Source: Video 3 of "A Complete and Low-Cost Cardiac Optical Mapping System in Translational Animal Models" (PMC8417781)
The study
The authors build an inexpensive camera, LED and perfusion set-up and test it on isolated, Langendorff-perfused rabbit and pig hearts.

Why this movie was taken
It tests calcium imaging. A New Zealand White rabbit heart is loaded with rhod-2AM, which reports cytosolic calcium, and given blebbistatin to reduce contraction. Left panel: electrical pacing; right panel: ventricular fibrillation, induced by a 9 V battery or rapid pacing. The baseline is removed and the normalized signal is overlaid in reddish tones on the heart; brighter means more signal (the paper equates bright with depolarized, dark with repolarized). Two dark prongs at the left panel's edge are unlabelled; pacing used a bipolar electrode. Clocks start at 0 ms; the last frame shows one centred heart, apparently the right-panel view, at 4990 ms. Pacing rate, any drug and scale are not given.

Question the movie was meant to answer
How does the calcium signal move over the heart surface in each of the two rhythms?

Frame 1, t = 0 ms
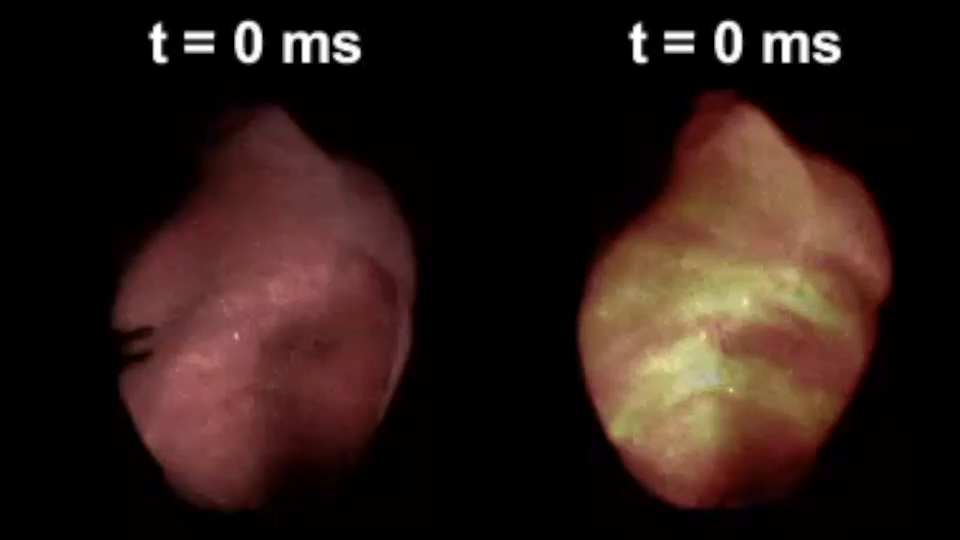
The ventricles of an isolated, perfused rabbit heart fill both views, base above and apex below; matching surface detail shows that both views are probably the same heart. Its myocytes form one electrically coupled sheet: gap junctions pass depolarization from cell to cell, L-type channels admit calcium, and ryanodine receptors then release far more from the sarcoplasmic reticulum. That rise normally triggers contraction, here damped by blebbistatin, before SERCA and the sodium-calcium exchanger clear it. Rhod-2 reports this cytosolic calcium (if the file is matched correctly), so its pattern follows electrical excitation with a short lag and outlasts the upstroke. The experiment asks how that pattern travels when one site drives the heart and when fibrillation does.

The paced heart appears to be late in recovery: its ventricles show only a faint, even calcium signal, as expected if all its cells were excited together and are clearing together. The two prongs at the ventricular margin are probably the bipolar electrode, so the next wave should start there.

The fibrillating heart is out of step with itself. Bands of high calcium cross the mid-ventricle, separated by a low-calcium strip, so neighbouring regions occupy different phases of release and recovery. The extreme apex is dim too, which may only reflect weak recording there. This fits several wavefronts or a re-entrant circuit, but one frame cannot show direction or rotation.

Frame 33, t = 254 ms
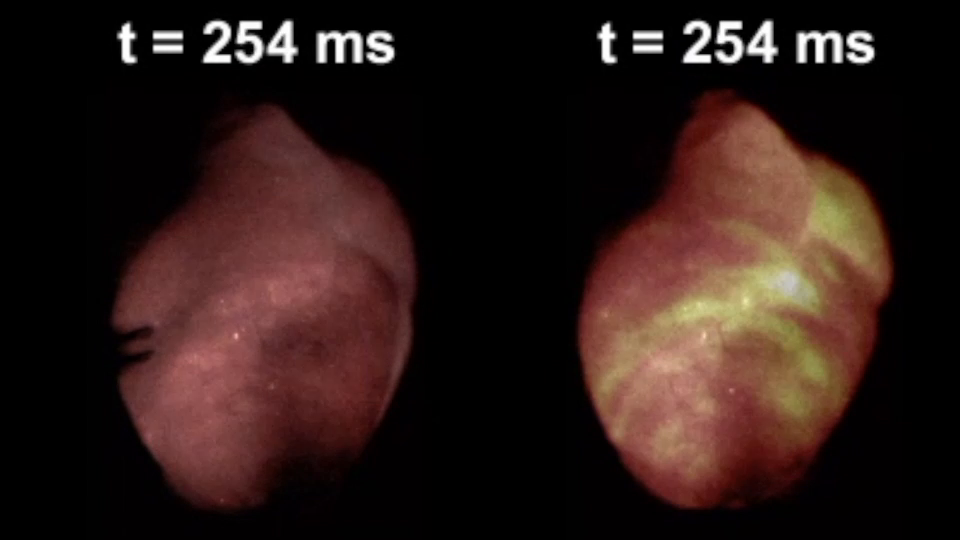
The paced heart completes one coordinated calcium cycle. Its ventricles finish clearing the previous transient by about 62 ms. Calcium then rises at 78 ms in the myocytes beside the prongs, making them the probable stimulus site. By 94 ms the front is partway across, and by 126 ms most of the visible ventricular surface is high. Fast spread fits gap-junction conduction triggering ryanodine-receptor release. The slower fall, half complete near 200 ms beside the electrode and near 240 ms at the far margin, fits SERCA and exchanger clearance in the order of activation.

The lobe beside the base, probably an atrial appendage, brightens faintly from about 174 ms and peaks at 206 ms, some 70 ms after the ventricle next to it. This late, separate rise suggests that the beat reaches the atrium backwards through the AV node, although residual motion could contribute.

The fibrillating ventricles hardly ever rest together. Their calcium bands rearrange within about 32 ms, probably because fragmented or re-entrant waves keep finding recovered tissue. Nearly the whole view dims briefly at 206 ms, too abruptly for calcium clearance alone, so normalization or light may contribute. The appendage is high at 14 to 30 ms and again from 254 ms but low between, perhaps following its own rhythm behind the insulating fibrous annulus.

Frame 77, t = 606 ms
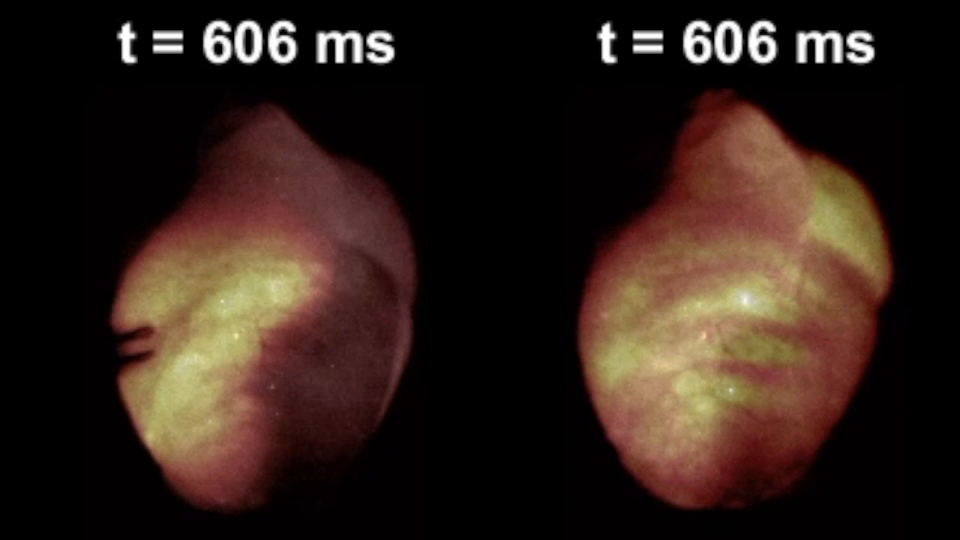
The paced ventricles complete another cycle and start the next, so one stimulus site is probably capturing the whole sheet. At 350 ms calcium is high beside the prongs and the opposite side is still low. By 382 ms most of the ventricle has joined, and the signal then drains until about 574 ms. At 606 ms the front stands slightly beyond its 350 ms position, implying a cycle near 250 ms. The late-activated side stays high longer, as expected if each cell clears calcium on its own clock. The main front stops short of the appendage, probably at the insulating annulus, yet the appendage again brightens faintly near 446 ms. Excitation therefore probably reaches the atrium late and backwards, through the AV node.

The fibrillating ventricles keep reshaping their bands without a sustained shared low phase, probably because reactivation interrupts SERCA's clearance. Their appendage rises as a unit, highest near 414 and 590 ms, strengthening the case for a slower atrial rhythm than the ventricles have. The bands may partly follow fibre direction, where conduction is fastest, but no re-entrant circuit is resolved.

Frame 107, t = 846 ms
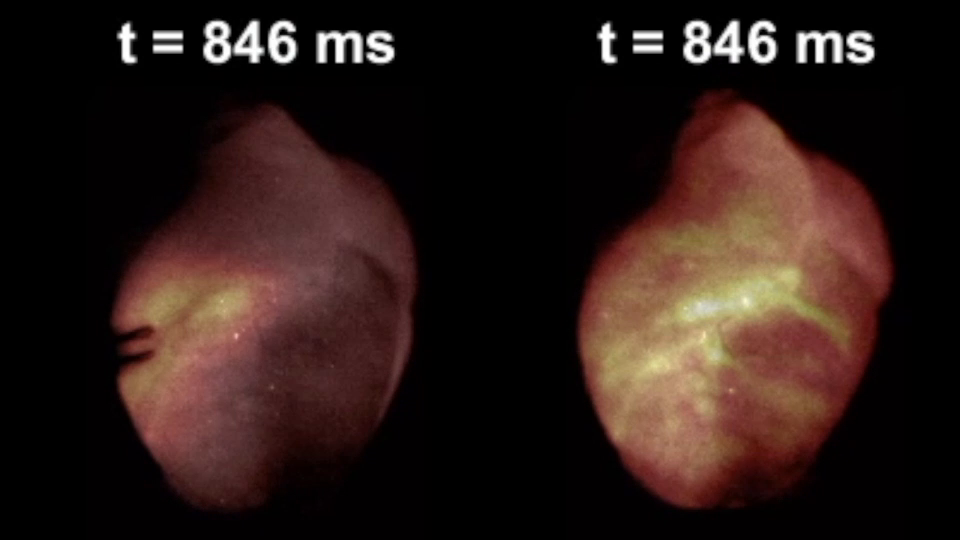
The paced ventricles finish a third coordinated calcium transient and begin a fourth, again at a regular interval. The front crosses to the far side by 638 ms. Myocytes near the prongs then clear first, with the late-activated side still slightly high at 734 ms, and the sheet is low by 798 ms. At 846 ms the new front lies behind its 606 ms position, fitting the roughly 250 ms cycle. It reaches farther obliquely toward the base than toward the apex, probably because conduction is fastest along the epicardial fibres.

The fibrillating ventricles still share no lasting quiet phase: the apical half is broadly high at 798 ms, nearly everything dims around 830 ms, and a low patch bordered by a narrow band stands out by 846 ms, perhaps recovered tissue beside a new or blocked front. Their appendage peaks again at 718 ms, about 130 ms after 590 ms, suggesting a fairly regular rhythm.

The extreme apex stays dark even in paced beats, although its small signal rises by a normal fraction, so it is probably weakly recorded rather than always recovered.

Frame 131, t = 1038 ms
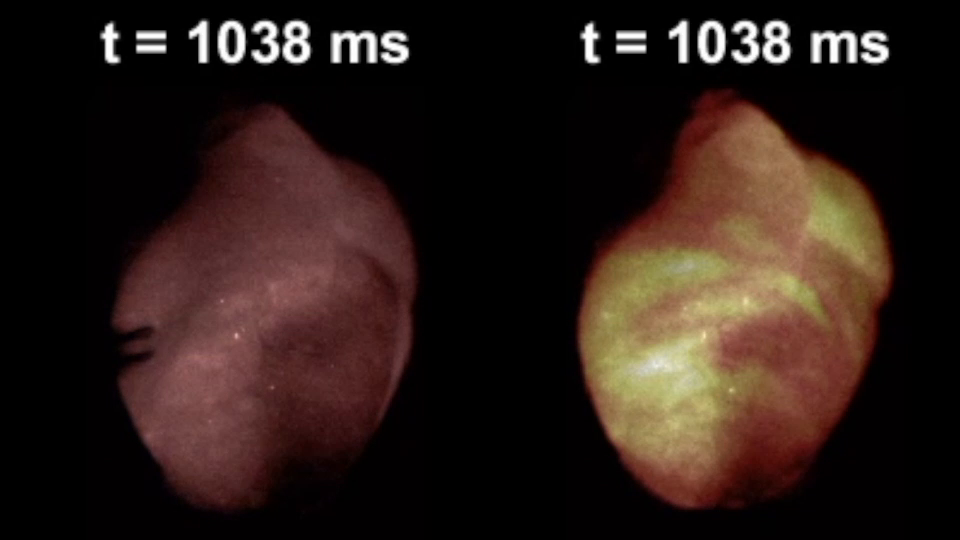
The paced ventricles complete their fourth calcium transient. Release spreads far faster than clearance: the front goes from the electrode side to most of the ventricle between 846 and 878 ms, while the decline takes until about 1038 ms. Myocytes near the prongs are already low at 974 ms, and no new front has appeared at 1038 ms, as expected with a roughly 250 ms cycle.

The fibrillating ventricles stay continuously active, with broad high-calcium areas breaking into narrow strips and merging again. Frequent reactivation probably catches cells before SERCA finishes clearing calcium. No wave can be followed round a circuit. Their appendage peaks near 894 ms, falls by 1006 ms and is high again by 1038 ms, close to a 150 ms rhythm, slow enough for its signal to fall fully between transients.

The low patch of 846 ms lies in tissue that also looks dim in paced beats. There, however, the paced signal rises by as large a fraction of its resting level as elsewhere. The patch is probably dim because of dye, light or overlying tissue, not because it releases little calcium, so the 846 ms low probably was a real recovery.

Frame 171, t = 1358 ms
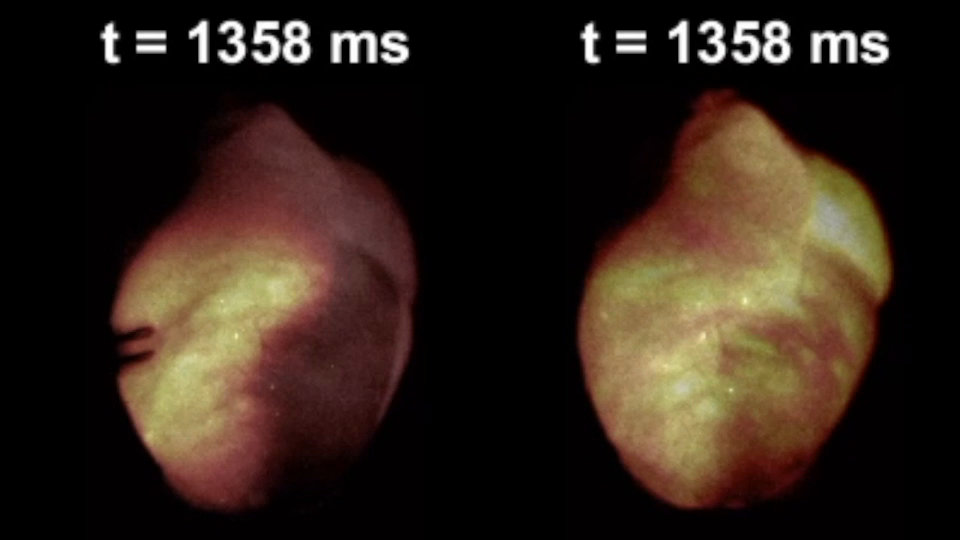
The paced ventricles complete a fifth calcium transient and start a sixth. At 1086 ms release is caught near its origin, as a small oblique streak beside the electrode. That early elongation supports faster conduction along epicardial fibres. Most of the sheet is high by 1150 ms, then clears to a low near 1310 ms. The next front is already halfway across at 1358 ms, well beyond its position at 846 ms, 512 ms earlier, so the true cycle is slightly under 256 ms. Their appendage brightens faintly again near 1214 ms, about 100 ms after most of the ventricle, as expected if each paced beat conducts backwards to the atrium.

The fibrillating ventricles keep reshuffling calcium: fine oblique stripes at 1246 ms become a high area near the base at 1310 ms, then broad patchy activity. Probably wavelets meet unevenly recovered cells, but no circuit can be traced.

Their appendage peaks at 1054, 1198 and 1358 ms and is lower between, reinforcing a rhythm near 150 ms. At roughly 390 per minute, this is too fast for sinus rhythm. It could be an atrial tachyarrhythmia, or the atrium could be driven by those ventricular waves that pass backwards through the AV node.

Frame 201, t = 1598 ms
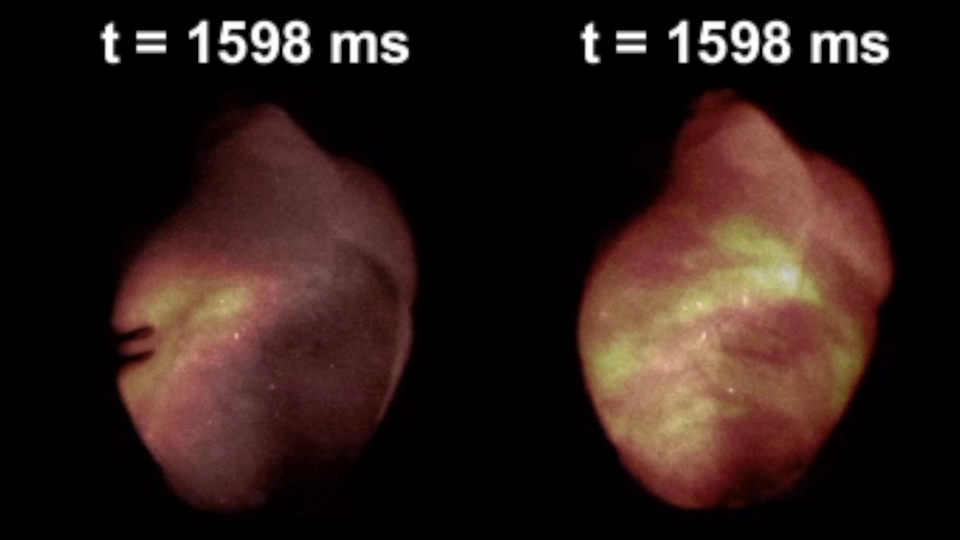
The paced ventricles complete their sixth calcium transient and begin a seventh. Release reaches the far side by 1406 ms, clearance is under way by 1438 ms, and the sheet is lowest at 1566 ms. By 1598 ms calcium has risen again in an oblique territory around the electrode, longest toward the base, in keeping with faster conduction along the fibres. At 1470 ms two areas still look brightest, but they are also bright at rest. Relative to their own transient they clear no later than their neighbours, so the time of activation, not signal size, sets the order of recovery.

The fibrillating ventricles still never rest together. High calcium lies in the lower ventricle at 1406 ms, near the base at 1438 ms, toward the apex again at 1566 ms, then near the base at 1598 ms. The 1438 and 1598 ms patterns share the basal location but little else, and many regions rise and fall more than once between them, so a repeated path is not established. No circuit is traceable. Their appendage peaks near 1534 ms, about 176 ms after its last peak, so its interval varies.

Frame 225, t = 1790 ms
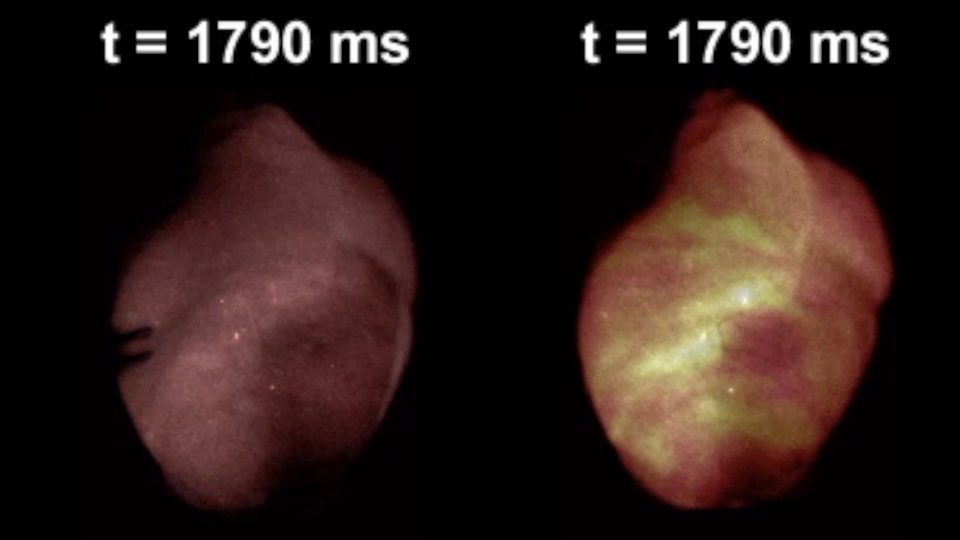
The paced ventricles complete their seventh calcium transient, repeating the regular pattern. Release reaches nearly all the responsive sheet within 32 ms, by 1630 ms. Clearance takes over after 1662 ms, fastest between 1694 and 1758 ms, leaving calcium low at 1790 ms with no new front. The two oblique areas that look bright longest are also bright at rest. They clear on the same schedule as their neighbours, while the far margin, activated last, is truly the last to recover.

The fibrillating ventricles remain active throughout. A basal band at 1726 ms lies where one lay at 1598 ms, but the rest of the pattern differs, as it does between the mid-ventricular strips of 1630 and 1790 ms. Waves therefore revisit sites without replaying one route. The low patch deepens from 1758 to 1790 ms, so its cells probably do recover. Their appendage is high from 1646 to 1662 ms, then low from 1710 to 1790 ms, keeping an irregular rhythm slower than that of the ventricles.

One caution: the brightest strips overlie tissue that is bright at rest, so uneven light probably exaggerates the banding. No circuit is traceable.

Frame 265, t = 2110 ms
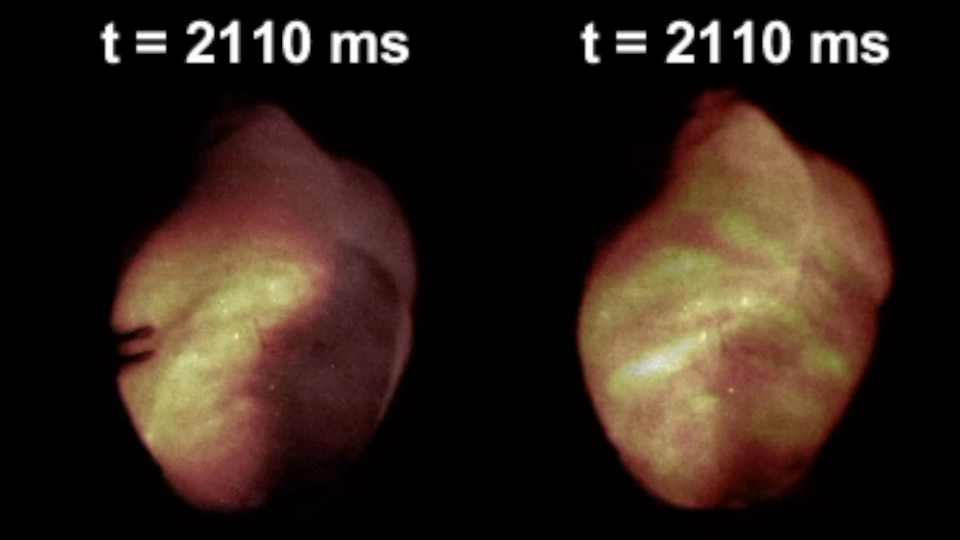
The paced ventricles complete an eighth calcium transient and are well into a ninth. Release covers about half the sheet at 1854 ms and nearly all of it by 1886 ms. Calcium is falling by 1950 ms and low by 2046 ms. The 2110 ms front stands slightly beyond its position 256 ms earlier, and fronts at 1086, 1598 and 1854 ms were successively more advanced, so the true cycle is slightly shorter than 256 ms, nearer 250 ms.

The fibrillating ventricles still share no lasting quiet phase, although most of the surface dims for a moment at 2062 ms around a narrow strip. A basal focus at 1854 ms reappears at 2014 ms, but the pattern around it differs, and the broad basal band of 1950 ms gives way to an oblique strip farther from the base at 2110 ms. No repeated path is established, probably because wavelets keep meeting differently recovered cells.

Their appendage is high from 1854 to 1886 ms and again at 1982 ms, then low at 2046 to 2094 ms. The interval of roughly 110 ms is shorter than most, so its rhythm is irregular.

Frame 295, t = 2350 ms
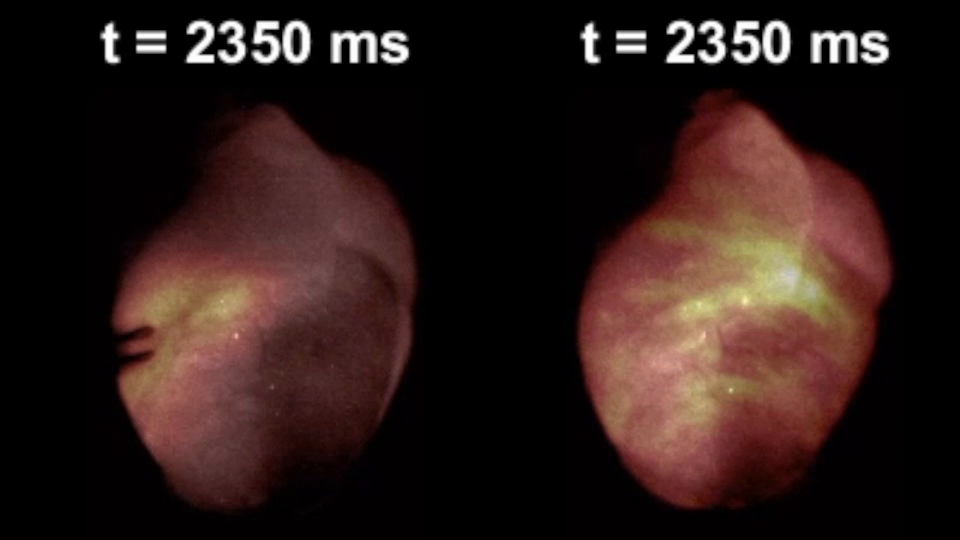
The paced ventricles complete their ninth calcium transient and begin a tenth. Release reaches nearly the whole responsive sheet by 2142 ms. Clearance is under way by 2190 ms, with the early-activated tissue beside the electrode dimming first, and calcium is low by 2302 ms. By 2350 ms an oblique front again spreads from the electrode, farthest toward the base. Its limited extent, as at 1598 ms three cycles earlier, supports the period near 250 ms and stable capture.

The fibrillating ventricles again share no lasting quiet phase. An oblique high-calcium area returns by 2270 ms close to its 2110 ms site, but the rest of the pattern differs, and basal bands appear at 2190, 2302 and 2350 ms. Wavelets probably revisit tissue as it recovers, without a fixed route; no circuit is traceable.

Their appendage is high from 2126 to 2158 ms, rises only modestly at 2270 ms and is low at 2302 and 2350 ms. At least one expected transient is therefore missing or very small, so the atrial activity is irregular.

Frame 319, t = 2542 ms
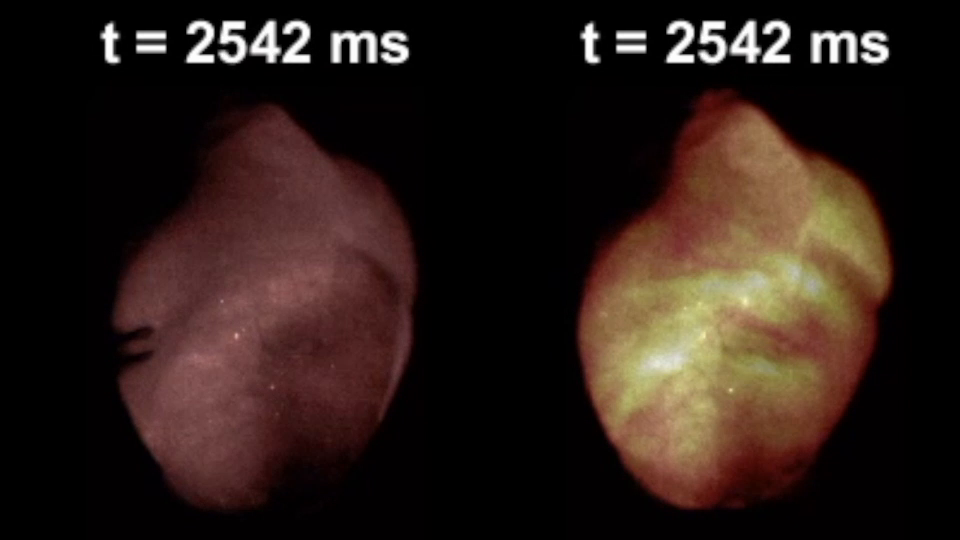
The paced ventricles complete their tenth calcium transient. Release spreads from the electrode territory to nearly the whole responsive sheet by 2382 ms and stays high at 2414 ms. Clearance then dominates: tissue beside the electrode dims first at 2446 ms, the late-activated far side follows, and the sheet is low by 2542 ms with no new front. Regular capture continues.

The fibrillating ventricles come closer to sharing a low phase at 2478 ms, yet narrow strips near the base and far margin stay high. Activity is widespread at 2382, 2446 and 2542 ms, so waves are probably partly coordinated at times, although the abrupt, nearly complete dimming may also reflect normalization or light. A basal focus of 2350 to 2382 ms reappears at 2510 ms, but the patterns of 2382 and 2542 ms do not match overall, so no repeated path is established and no circuit is traceable.

Their appendage is strongly high from 2398 to 2446 ms, low at 2478 to 2510 ms and high again at 2542 ms, so its rhythm resumes at about 145 ms after the missed transient.

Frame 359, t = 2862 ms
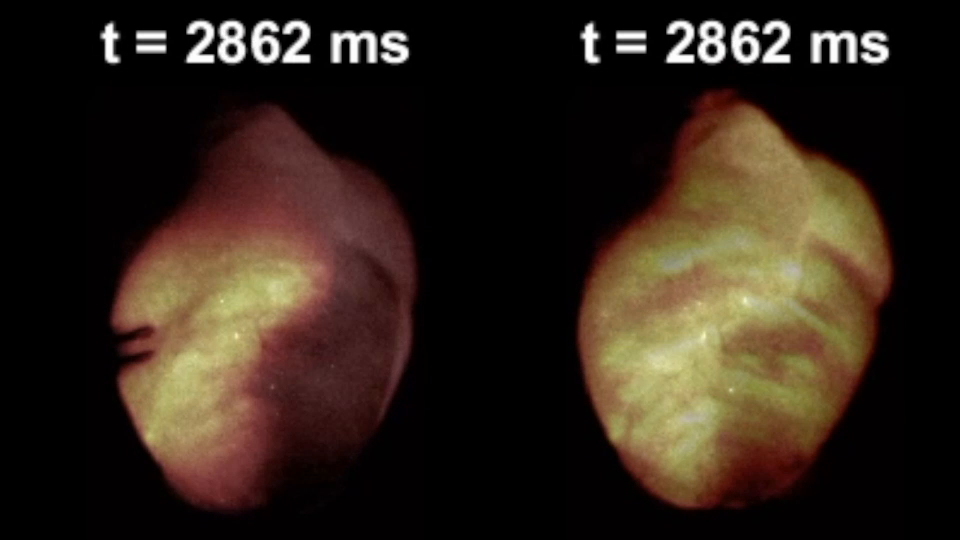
The paced ventricles complete their eleventh calcium transient and are well into a twelfth. At 2590 ms release is confined to an oblique streak beside the electrode, as at 1086 ms. These starts lie six cycles apart, giving about 251 ms per beat (roughly 240 per minute). Nearly the whole responsive sheet is high by 2654 ms. Calcium then falls near the electrode first (2702 ms) and is lowest at 2814 ms. The twelfth front is about halfway across at 2862 ms.

In the fibrillating ventricles, a bright basal band at 2590 ms narrows by 2654 ms, then fine oblique strips spread until most of the surface is elevated at 2862 ms. Overlapping wavelets probably re-excite cells before SERCA lowers calcium fully; no circuit is traceable.

Their appendage is high at 2542, 2702 and 2862 ms and low at 2590 to 2654 and 2814 ms, keeping a rhythm near 155 ms. The adjoining basal lobe is bright not only at 2702 and 2862 ms but also at 2574 and 2622 ms, when the appendage is fading or low. It follows the ventricles' overall brightness, so it is probably not atrial and may mostly carry scattered light.

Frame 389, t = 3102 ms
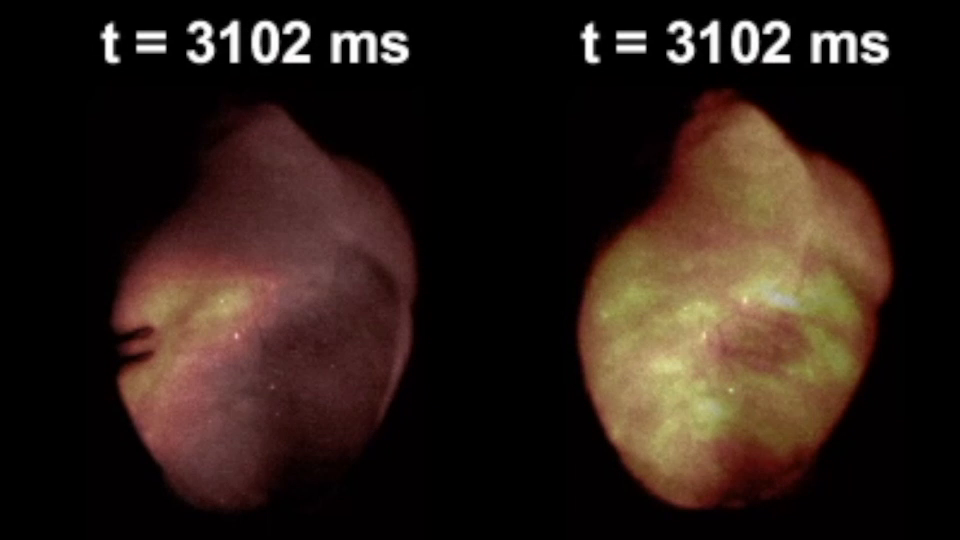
The paced ventricles complete their twelfth calcium transient and begin a thirteenth, so regular capture holds. Release reaches nearly the whole responsive sheet by 2910 ms. SERCA and the exchanger probably dominate by 2942 ms, with tissue beside the electrode dimming first, and calcium is lowest near 3070 ms. By 3102 ms a new oblique front extends from the electrode toward the base, as at 2350 ms; three cycles in 752 ms support about 251 ms per beat.

In the fibrillating ventricles, high calcium contracts to basal and mid-ventricular strips at 2910 ms, broadens obliquely by 3022 ms, narrows again by 3070 ms and is patchily widespread at 3102 ms. This suggests brief, partial coordination of wavelets, but no circuit is traceable.

Their appendage is high at 2862 to 2878 ms and again, more weakly, at 3022 ms, about 145 ms later. The basal lobe is raised at 2942 ms as the appendage declines, and only modest at the appendage's 3022 ms peak, again following the ventricles' brightness instead.

